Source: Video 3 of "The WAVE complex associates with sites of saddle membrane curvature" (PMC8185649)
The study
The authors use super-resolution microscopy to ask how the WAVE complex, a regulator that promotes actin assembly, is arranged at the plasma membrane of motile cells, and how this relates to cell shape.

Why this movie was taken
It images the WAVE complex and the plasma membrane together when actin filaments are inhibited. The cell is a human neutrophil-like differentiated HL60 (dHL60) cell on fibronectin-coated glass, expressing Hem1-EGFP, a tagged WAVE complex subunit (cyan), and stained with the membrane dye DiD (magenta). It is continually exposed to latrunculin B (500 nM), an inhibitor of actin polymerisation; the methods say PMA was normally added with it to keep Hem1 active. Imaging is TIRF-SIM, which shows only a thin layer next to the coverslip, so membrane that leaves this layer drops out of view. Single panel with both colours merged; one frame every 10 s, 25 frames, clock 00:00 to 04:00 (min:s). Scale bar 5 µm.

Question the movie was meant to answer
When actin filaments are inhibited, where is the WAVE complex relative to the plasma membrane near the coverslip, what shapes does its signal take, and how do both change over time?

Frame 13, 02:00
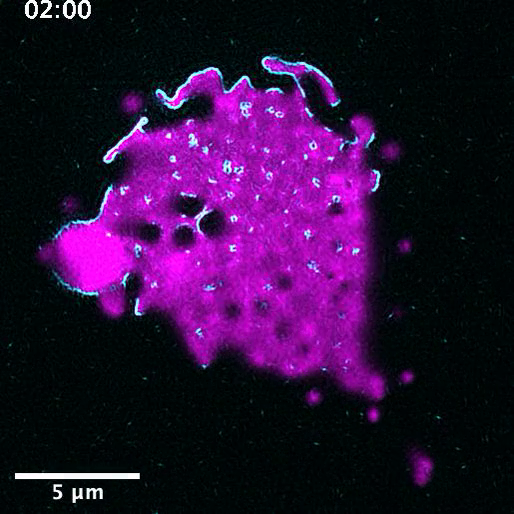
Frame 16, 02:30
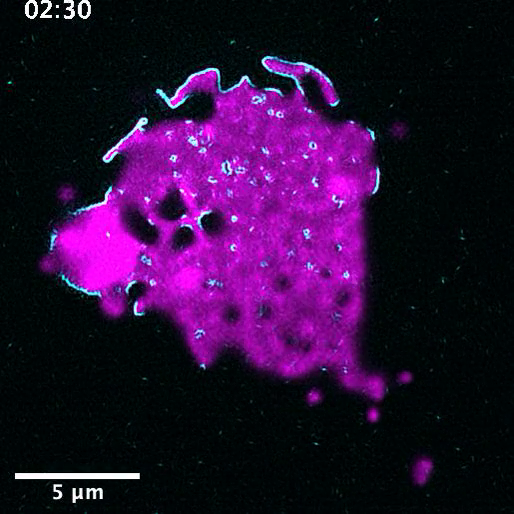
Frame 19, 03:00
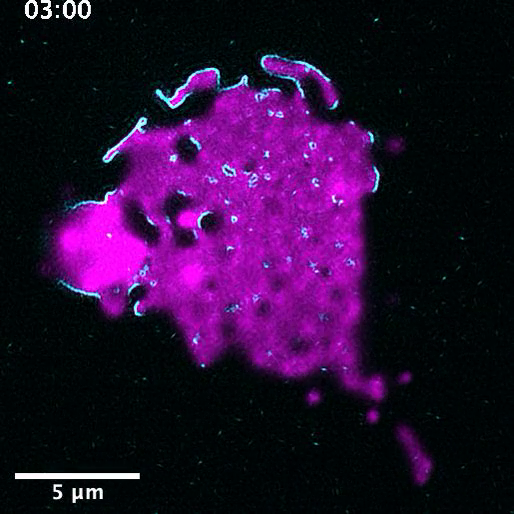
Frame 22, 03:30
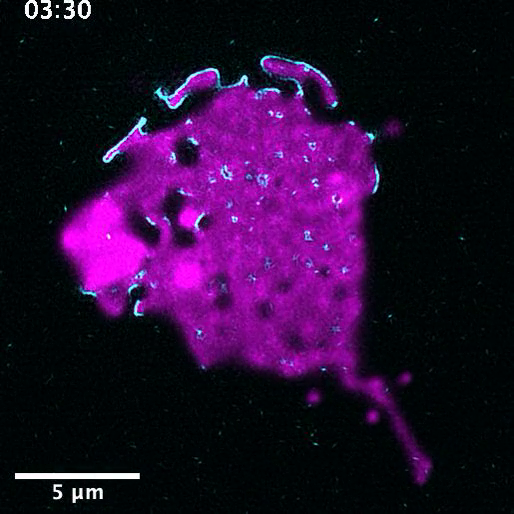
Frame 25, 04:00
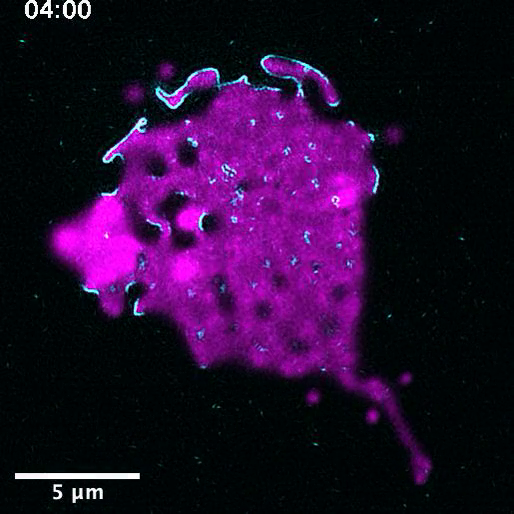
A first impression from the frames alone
Hem1 wraps the convex tips of membrane strips as well as concave gap rims, which a pure saddle-curvature rule does not predict. Frames: from about 01:50 the bars carry Hem1 along their sides and around rounded ends, while interior gaps carry it on concave rims. Established geometry: the rim of a hole or neck is saddle-shaped, whereas a rounded strip tip curves the same way in both directions. Inference: if both are plasma-membrane edges of this kind, WAVE may follow a sharply bent edge in cross-section, retained active Rac or edge immobility, rather than saddle shape alone. Membrane height is not measured, and a strip attached above the TIRF layer could have saddle-shaped sides.

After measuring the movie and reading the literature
WAVE also caps outward-curving tips of stranded membrane
In one neutrophil-like cell with actin blocked, the actin regulator WAVE was seen on the rounded outer ends of both membrane strips left stranded at the front, as well as on some inward-curving rims; why it sits there, and the true 3D shape of those ends, were not tested.

Three tests that this finding needs could not be run: the height of the strips, a Rac signal, and the raw separate channels. The idea that Hem1 breaks a saddle rule is therefore not demonstrated. A fourth test, whether the direction of in-plane bending is irrelevant, came out against a strict version.

What is seen, in one cell: when latrunculin removes actin filaments, the membrane behind the front lifts out of the thin TIRF layer and leaves narrow strips. Both named strips, 2 of 2, carry Hem1 on their outward-rounded ends. Only one is wrapped. At the upper-left bar a single line becomes a resolved U at frame 12 and persists in 14 of 14 frames. The right strip has a tip cap, a fading outer line, a bare stretch between them and a bare distal inner flank. Both tips were already bright in frame 1; only the bar's inner flank is newly lined.

Over the front in late frames, 12 of 12 tracked convex sites and 6 of 17 concave sites are Hem1-positive. In the first five frames there was no such excess. An abrupt membrane edge goes with Hem1 (2 against 4.5 pixels), but the merged video leaks Hem1 into the red channel, and a cleaner measure is weaker. At matched width, late convex edge is still labelled more often than concave, 92% against 64%; at matched fullness the early frames show the opposite. The right cleft also carries Hem1 patches on its body side.

Video 2, one other cell under latrunculin A, shows at least five outlined convex tips, some appearing after drug, one or two reopening. Without a membrane dye, newly placed label cannot be told from membrane newly reaching the glass.

My reading, about even odds, is that Hem1 can sit on crisp front rims of either in-plane direction, probably because they are tightly bent in cross-section while signalling stays active. That cause is untested. Old label retained on a stuck edge is a strong rival (about 30%), and a hidden saddle is possible.

The source paper shows the cap in Fig 4A without comment, reports similar z-bending at necks and protrusion tips, and already invokes negative-curvature sensing at lamellipodial tips. A later dHL60 study places WAVE on the outward-curved front rim with actin intact. What remains new is a description: convex ends of stranded strips keep Hem1 without F-actin. It is a caveat worth a 3D test, not a contradiction of the paper.

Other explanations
(1) Inherited front label, kept by adherent, immobile edge or persistent Rac/PMA: about 30% as main cause. For: 2 of 2 strip tips and the outer faces are bright from frame 1; the inner flank of the right strip never gains Hem1; the late convex excess fits survival of old front corners. Fig 3C shows rings need Rho-family activity. Against: bar inner flank new at frame 12; Video 2 tips light up after drug, though they may only have entered the TIRF layer. Rac not imaged; untested.
(2) Tips are saddles in 3D: about 15%. For: z not measured; the right strip's inner side is graded. Against: membrane is bright to the capped end. Not excluded.
(3) Blur, merge or bleed-through making a false cap: under 5%. Against: double line resolved in 14 of 14 frames, cap visible in the single-channel WAVE panel of Fig 4A.
(4) True preference for convex edge: not excluded as a late effect (92% against 64% at matched width); against it, frames 1-5 show the reverse or none. Included in the uncertainty above.

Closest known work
Nearest: PMC8185649 (opened), the source itself: WAVE at saddles, necks, closing holes and lamellipodial edges; shows but does not analyse these tips.
PMC10499897 (opened, passages): in dHL60 cells WAVE2/Hem1 accumulates in the highly outward-curved leading-edge rim where Snx33 is depleted. Same cell type and convex-rim placement; actin intact, no stranded strips.
PMC5154761 (opened, passages): Dictyostelium SCAR/WAVE marks borders of Ras/PIP3 patches, kept at 1 µM but lost at 5 µM latrunculin A; a signalling-border alternative.
PMC10203436 (opened, passages): theory of convex curved nucleators at protrusive rims, citing the source.
Left as new: only the description that convex ends of stranded strips carry Hem1 without F-actin (2 of 2 strips here, at least five tips in Video 2). Searches 23-25 and 31-34 cover openly licensed titles and abstracts only.

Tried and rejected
Raw red-gradient sharpness (rho 0.79-0.81): contaminated by cyan in red. Subtracted width: residual circularity from saturation. Off-line fullness: inflated by narrow strips. Amount at tip against flank: saturated. Contour pixels are not independent; sites counted instead, thresholds for convex (3) and concave (2) unequal, so the < -3 count is also given.
Went against my reading: 'body side is bare' holds for the bar's gap (15-47 in 24 of 25 frames, 121 in frame 23) but not the right cleft, whose body side carries Hem1 patches (123-218 after frame 1); concave edges less often labelled than convex at matched width late; no new strip tip; rear edges conflict: below 3 px 84-93% positive by width, yet 5% positive at fullness 0.85-1.3, so nothing is claimed for the rear.

